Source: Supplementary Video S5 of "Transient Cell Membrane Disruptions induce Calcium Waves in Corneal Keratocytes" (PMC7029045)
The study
The authors use a multiphoton laser to make a small membrane wound in a single corneal stromal cell, human or mouse, in culture or in corneal tissue, and record calcium in that cell and its neighbours under different drugs and media.

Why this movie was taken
It is one of a set testing where any calcium signal comes from. Cultured primary human corneal stromal cells are in calcium-free medium (K-SFM) with BAPTA-AM (50 µM, 1 h), a membrane-permeable calcium chelator. The comparison is K-SFM with 1 mM calcium. Green is the calcium dye Cal-520-AM (brighter when calcium rises). Single panel; the red circle marks the laser target on the source cell (targeted region 9 µm across; 820 nm, one full-power pulse). 20x objective, 1 scan per second, 50 scans. No clock or scale bar; the moment of the pulse is not stated. The coloured strip at the left edge is not explained.

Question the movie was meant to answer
With calcium removed outside and chelated inside the cells, does green fluorescence change in the targeted cell or its neighbours after the laser pulse, and if so when and where?

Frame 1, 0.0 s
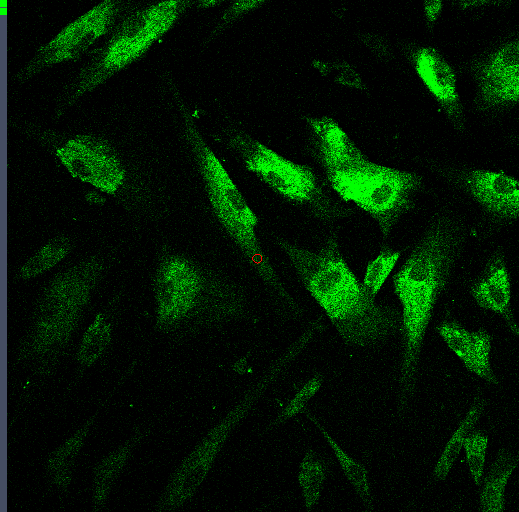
These are primary human corneal stromal cells, elongated or polygonal and spread at low density, some with thin processes reaching toward neighbours. A cell normally holds cytosolic calcium near 100 nM against roughly millimolar calcium outside and a large store in the endoplasmic reticulum. In other cells, a membrane tear lets calcium rush in, which drives resealing by vesicle fusion. Stores can add to the rise, and ATP leaking from the wound or messengers crossing gap junctions can carry the signal to neighbours.

Here both sources are handicapped: the medium has no added calcium, so influx should be minimal, and BAPTA should capture calcium released from stores. A remaining rise would point to stores outrunning the chelator; a loss of signal in the wounded cell could instead mean dye escaping through the tear.

The cells appear to be at rest, though one frame cannot show dynamics. Cal-520 fills their cytoplasm, with most nuclei dimmer, and the target sits where a spindle-shaped cell narrows from its body into a process. That cell has no bright focus at the target. Brightness differs widely between cells, but Cal-520 is not ratiometric, so this probably reflects dye loading and cell thickness as much as calcium.

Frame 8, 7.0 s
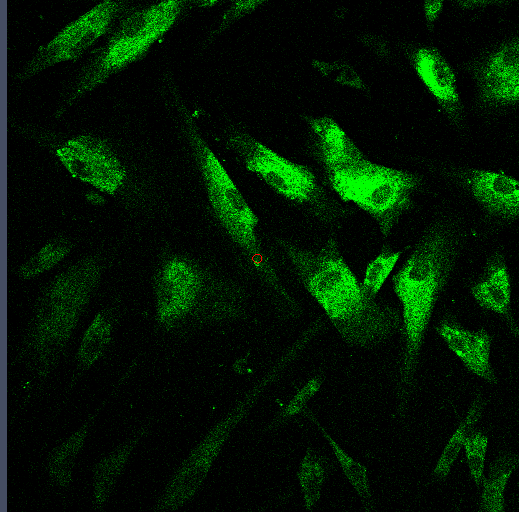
The targeted cell was probably wounded before the second scan, yet it shows no calcium wave. A tiny bright focus, about 5 µm across, appears at the edge of the target on the side toward the thin process by 1.0 s and stays in place through 7.0 s, while Cal-520 in the cell body holds its starting level and the process beyond shows no clear change. The silence cannot be put down to missing external calcium alone: in this study's companion movie of human cells in the same medium without the chelator, the wounded cell brightens about sevenfold by 1 s. Calcium from stores, or from traces left in the medium, can therefore still produce a large rise, and here BAPTA probably captures it.

The focus is probably not calcium. Similar lasting spots form at the target in the companion movies, with or without BAPTA, and remain there after the wounded cell's calcium signal has faded. That fits laser-altered, fluorescent material or dye held in damaged membrane. The cell body keeps its signal, so there is no sign yet of dye loss through a large open tear. Neighbouring cells also stay near their starting brightness, so no calcium signal has reached them so far.

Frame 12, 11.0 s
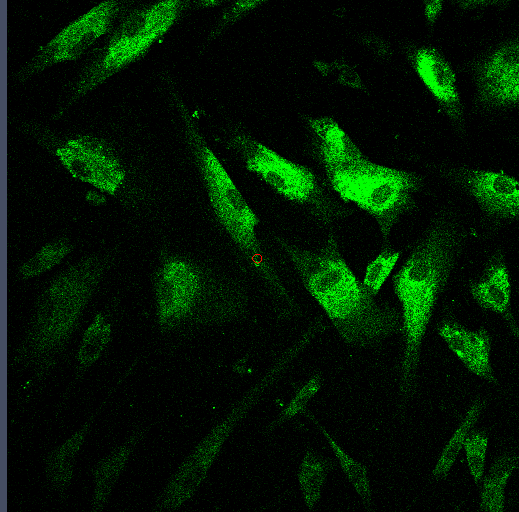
The targeted cell and its neighbours stay calcium-quiet through 11.0 s. Cal-520 in the targeted cell's body shows no sustained rise or fall, its process shows no clear change, and the tiny focus at the target edge neither spreads nor moves. A calcium signal that was merely slow to cross this cell should probably have begun to show by now. In the companion movie without BAPTA, in the same medium with no added calcium, a neighbour is beginning to brighten at about this time.

The neighbours' silence is harder to interpret. A wounded cell could still leak ATP, which in other cells opens stores through P2Y receptors and IP3, but these neighbours probably carry BAPTA too, so they could receive the message without showing it. Their steady signal therefore rules out a visible calcium response so far, not the release of a messenger.

The targeted cell also keeps most of its visible dye. This leaves the tear's state open: a small wound, one that closed passively, or one that loses dye too slowly to show yet would all look the same, and the frames do not yet confirm that the membrane was breached.

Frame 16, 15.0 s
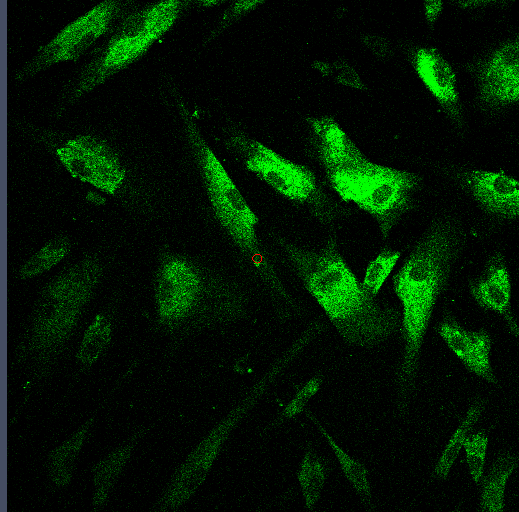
The targeted cell and its neighbours show no wound-driven calcium response through 15.0 s. Cal-520 in the targeted cell's body and a few scattered cells is 2-4% brighter than at 7-11 s, but the brightest neighbours do not change and there is no order outward from the wound, so this tiny shift does not look like a wave. The focus at the target edge is still small and fixed. Its failure to spread over many seconds argues further against free calcium, which would diffuse away or be bound by BAPTA, and favours laser-altered material or trapped dye.

The neighbours' continued silence now also covers the slower route. In living mouse skin, the calcium wave from a single ablated keratinocyte, carried by ATP and IP3, slows to a stop within about 13 s and 70 µm (PMC10899329), yet here neither the closest cells nor those farther away brighten in any order. No cell shows a spontaneous calcium transient either, which fits general buffering by BAPTA, though resting stromal cells may simply be quiet. The brightest cells are partly saturated on the display, so a small rise there could be missed; the dimmer cells, including the targeted one, have room to brighten.

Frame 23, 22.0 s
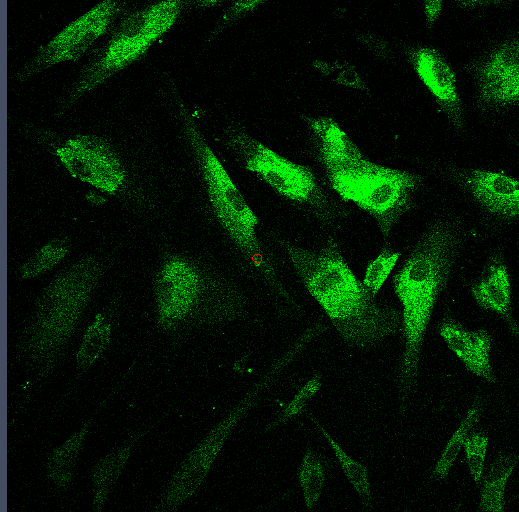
The targeted cell shows no calcium rise by 22.0 s, but it is starting to lose fluorescence in one place: its process just beyond the target has dimmed by about 12% since the first seconds, while its body does not dim. Thin parts of other cells do not dim in the same way, so bleaching or a general focus change cannot explain it. The fall begins next to the wound, which fits soluble Cal-520 leaking out through a tear, or free calcium falling there as the cytosol meets calcium-free medium. Either would be early evidence that the membrane was breached. The focus at the target edge remains small and fixed.

The targeted cell also keeps its shape: its body does not round up or bleb, and its thin process stays extended past the target. Prolonged calcium overload often causes contraction or blebbing in other cells, so this fits a cell spared from overload, though such changes can take minutes. The neighbours remain calcium-quiet, with no brightening ordered outward from the wound. Their silence fits BAPTA buffering with little calcium available outside.

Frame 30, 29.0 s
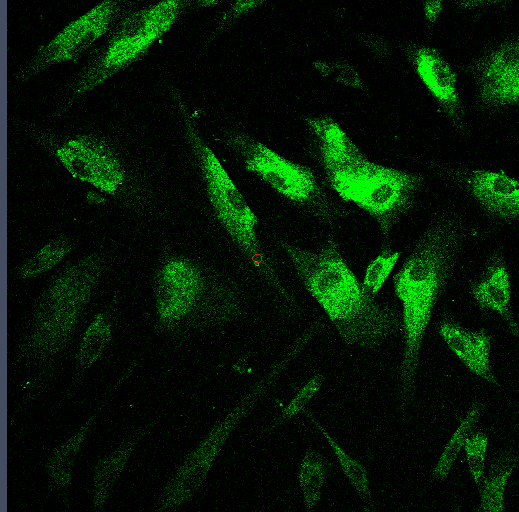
The targeted cell still shows no calcium rise at 29.0 s, but its soluble signal keeps draining. Cal-520 in the process beyond the target is now about 15% below its early level, and the nucleus has begun to darken, down about 7%, while the cytoplasm around it holds steady. Nuclei of other cells keep their brightness, so this is not focus drift or bleaching. Free dye crosses nuclear pores, so a dimming nucleus and process beside a steady cytoplasm suggest that soluble Cal-520 is escaping through the wound while dye held in organelles stays behind. A fall in free cytosolic calcium could contribute.

The order fits a leak at the target: the process beside the wound dims first and the nucleus, roughly 60 µm away, follows by several seconds. Resealing normally needs calcium entry in other cells, and in Dictyostelium laser pores stay open without external calcium (PMC5964096), so a slow or failed closure is plausible here.

Neighbours show no wave. After an hour with BAPTA and little calcium outside to replace losses, their stores may also hold less to release; the frames cannot distinguish emptied stores from release that BAPTA captures.

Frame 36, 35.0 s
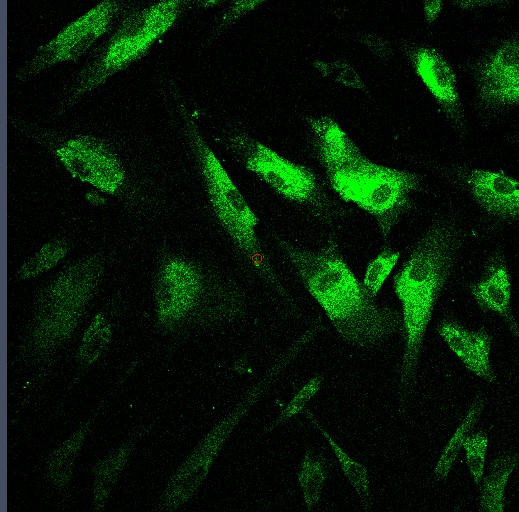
One distant cell is now gaining Cal-520 signal for the first time in the recording. A dim, broad polygonal cell, roughly 170-190 µm from the target, began to brighten slowly at about 30-32 s and is about 12% above its earlier level by 35.0 s. The rise covers most of the cell, while the cells beside it stay level, so calcium in that cell probably climbed, although a change in cell thickness or focus within it is possible. Cells between it and the wound did not brighten first in a comparable way, so this is not a visible wave spreading from the target. It may be a spontaneous event or a late reply to a diffusing messenger, and its slow, shallow climb fits calcium filling a cell loaded with BAPTA.

The targeted cell still shows no rise. Its nucleus is now about 12-15% dimmer than at the start and its process remains dim, while the perinuclear cytoplasm keeps its level, which continues to favour slow escape of soluble dye. Its body has not brightened after a delay, so no continuing entry has visibly overwhelmed the chelator there.

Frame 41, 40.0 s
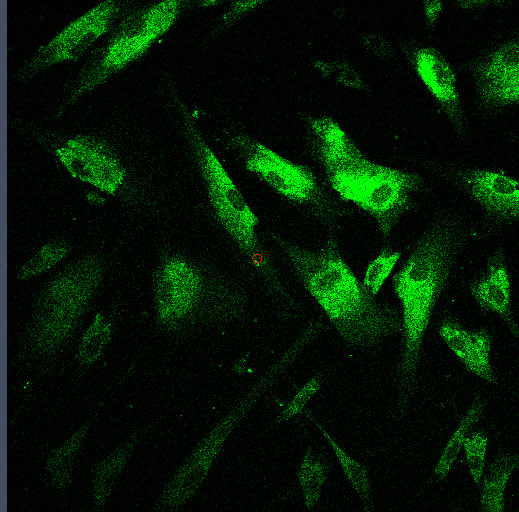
The distant polygonal cell continues to brighten and is about 23% above its early level at 40.0 s, close to levelling off. The rise has taken about ten seconds and now covers its whole spread area. That is far slower than the sub-second rise of a wounded cell without BAPTA, as expected if the chelator must be partly filled first. The cells nearer the wound still show no comparable rise, so the event has no visible path from the target and could be spontaneous.

The targeted cell remains without a calcium rise. Its nucleus is about 17% dimmer than in the first seconds and its process has lost a similar share, while the cytoplasm around the nucleus is unchanged and other nuclei keep their brightness. The small focus at the target edge stays fixed.

Store-operated entry is one route that could have produced a slower rise: in other cells, emptied endoplasmic reticulum activates STIM proteins, which open Orai channels. If an hour with BAPTA has drained the stores, those channels may be open, but with no calcium added outside they would have little to admit. The targeted cell shows no such climb.

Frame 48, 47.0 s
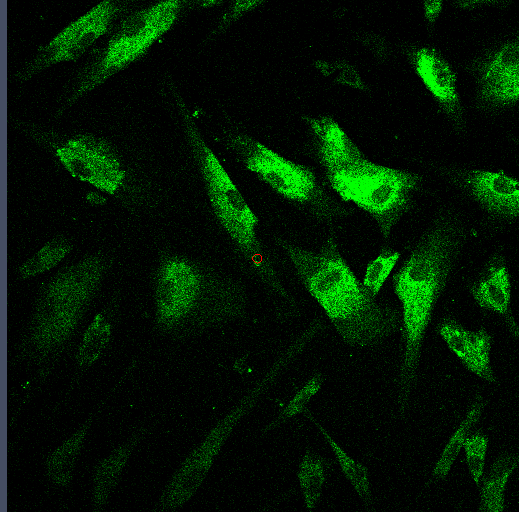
The targeted cell ends its 47th second without a calcium rise but with a clear loss of soluble signal: its nucleus is nearly 20% dimmer than at the start and the process beyond the target about 17% dimmer, while the cytoplasm around the nucleus is unchanged and other nuclei are steady. This pattern fits free Cal-520 draining through the wound while dye in organelles stays; a fall in free calcium would give a similar sign. Esterified indicators can become trapped inside organelles in other cells (PMC7181174), and such dye would neither leak through the plasma membrane nor report cytosolic calcium well.

The distant polygonal cell peaked at about 41 s, some 25% above its early level, and is now falling slightly. No wave passed through the cells between it and the wound. The focus at the target edge stays small without spreading.

The pulse therefore produces no visible calcium wave from the targeted cell. Because cells in the companion movie with no added calcium but no BAPTA do show one, intracellular chelation is probably the decisive part of this treatment.

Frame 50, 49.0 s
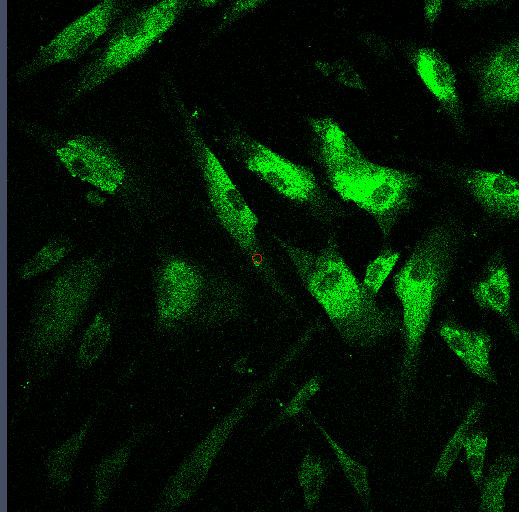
The targeted cell reaches the end of the recording at 49.0 s without any calcium rise. Its body keeps its signal and its spindle shape, with no visible rounding or blebbing, its nucleus and process remain dimmer than at the start, and the small focus persists at the target edge. The distant polygonal cell remains about 18% above its early level, having eased from its peak; no other cell shows a comparable rise.

The answer for this condition is therefore no detectable calcium wave, in the targeted cell or spreading from it, and one late, slow rise in a single remote cell whose link to the wound is unproven. The neighbours' silence need not mean that no messenger left the wound: in other cells, low external calcium opens connexin hemichannels (PMC11204158) and can even favour ATP release. The block more likely lies in the calcium free to respond, with store release captured by BAPTA. The companion condition without BAPTA supports this, and BAPTA with external calcium would show whether strong influx can break through. The loss of soluble dye suggests that the membrane was breached; a membrane-impermeant dye entering the cell would confirm it.

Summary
A plasma membrane wound normally exposes a cell with about 100 nM cytosolic calcium to roughly millimolar calcium outside. In other cells, the resulting influx, often joined by endoplasmic reticulum release, drives membrane resealing, while ATP or gap-junction messengers can carry a calcium signal to neighbours. Here the corneal stromal cells lack added external calcium and should carry BAPTA, so both sources are handicapped.

At 0.0 s the cells appear at rest, with Cal-520 mainly in the cytoplasm. By 1.0 s a tiny bright focus appears at the target edge, probably marking the pulse, and it persists to 49.0 s without spreading. The targeted cell's body never shows a calcium rise, and no wave spreads outward. From about 17 s its process beyond the target dims, and from about 24 s its nucleus does too, each by nearly 20% at the end, while the cytoplasm around the nucleus holds steady. This probably reflects soluble dye escaping through the wound. One remote cell brightens slowly from about 30 s, peaks about 25% up at about 41 s and then eases. The targeted cell neither rounds up nor blebs.

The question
No calcium rise is visible in the targeted cell, and none spreads to its neighbours, through 49.0 s. Green fluorescence does change in three places: the fixed focus at the target edge from 1.0 s, probably laser-altered material or trapped dye; a slow fall in the targeted cell's process and nucleus; and the late rise in one cell roughly 170-190 µm away, with no comparable rise in cells between.

The movie answers the question clearly for large or spreading signals. It answers only partly for small or subsecond signals, given BAPTA, scan noise and one scan per second. Companion movies show that equivalent human cells can respond: the wounded cell brightens by 1 s with 1 mM calcium, and also with no added calcium and no BAPTA, where a few neighbours follow over about 8-30 s. Missing external calcium alone therefore does not abolish the signal; adding the chelator does. This favours stores as a source, although trace calcium in the medium cannot be excluded, and one movie per condition is limited evidence.

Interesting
First, the targeted cell's nucleus and process dim while the nuclei of ten other cells stay within about 5%. Bleaching and general focus drift are therefore unlikely. I am confident of the dimming and moderately confident that it is dye loss through a tear rather than a fall in free calcium. In the mouse BAPTA companion movie the wounded cell's nucleus also darkens strongly while the cytoplasm around it does not. A calcium-insensitive soluble dye would separate dye loss from falling calcium, and a membrane-impermeant dye would show whether the tear stays open.

Second, the remote cell's late rise is clear, but its cause is not. It could be spontaneous, a delayed reply to ATP slowed by BAPTA, or a change in thickness or focus. Many cells in the mouse BAPTA movie also drift upward slowly, so a link to the wound has low confidence. Recording unwounded BAPTA-loaded cells, and repeating the wound with apyrase, would test it.

Third, the focus persists for about 48 s and loses only a little brightness. Similar spots form at the target in the companion movies and outlast the calcium signal, so I am fairly confident it is not calcium. Repeating the pulse in cells without dye would show whether it is damaged material.

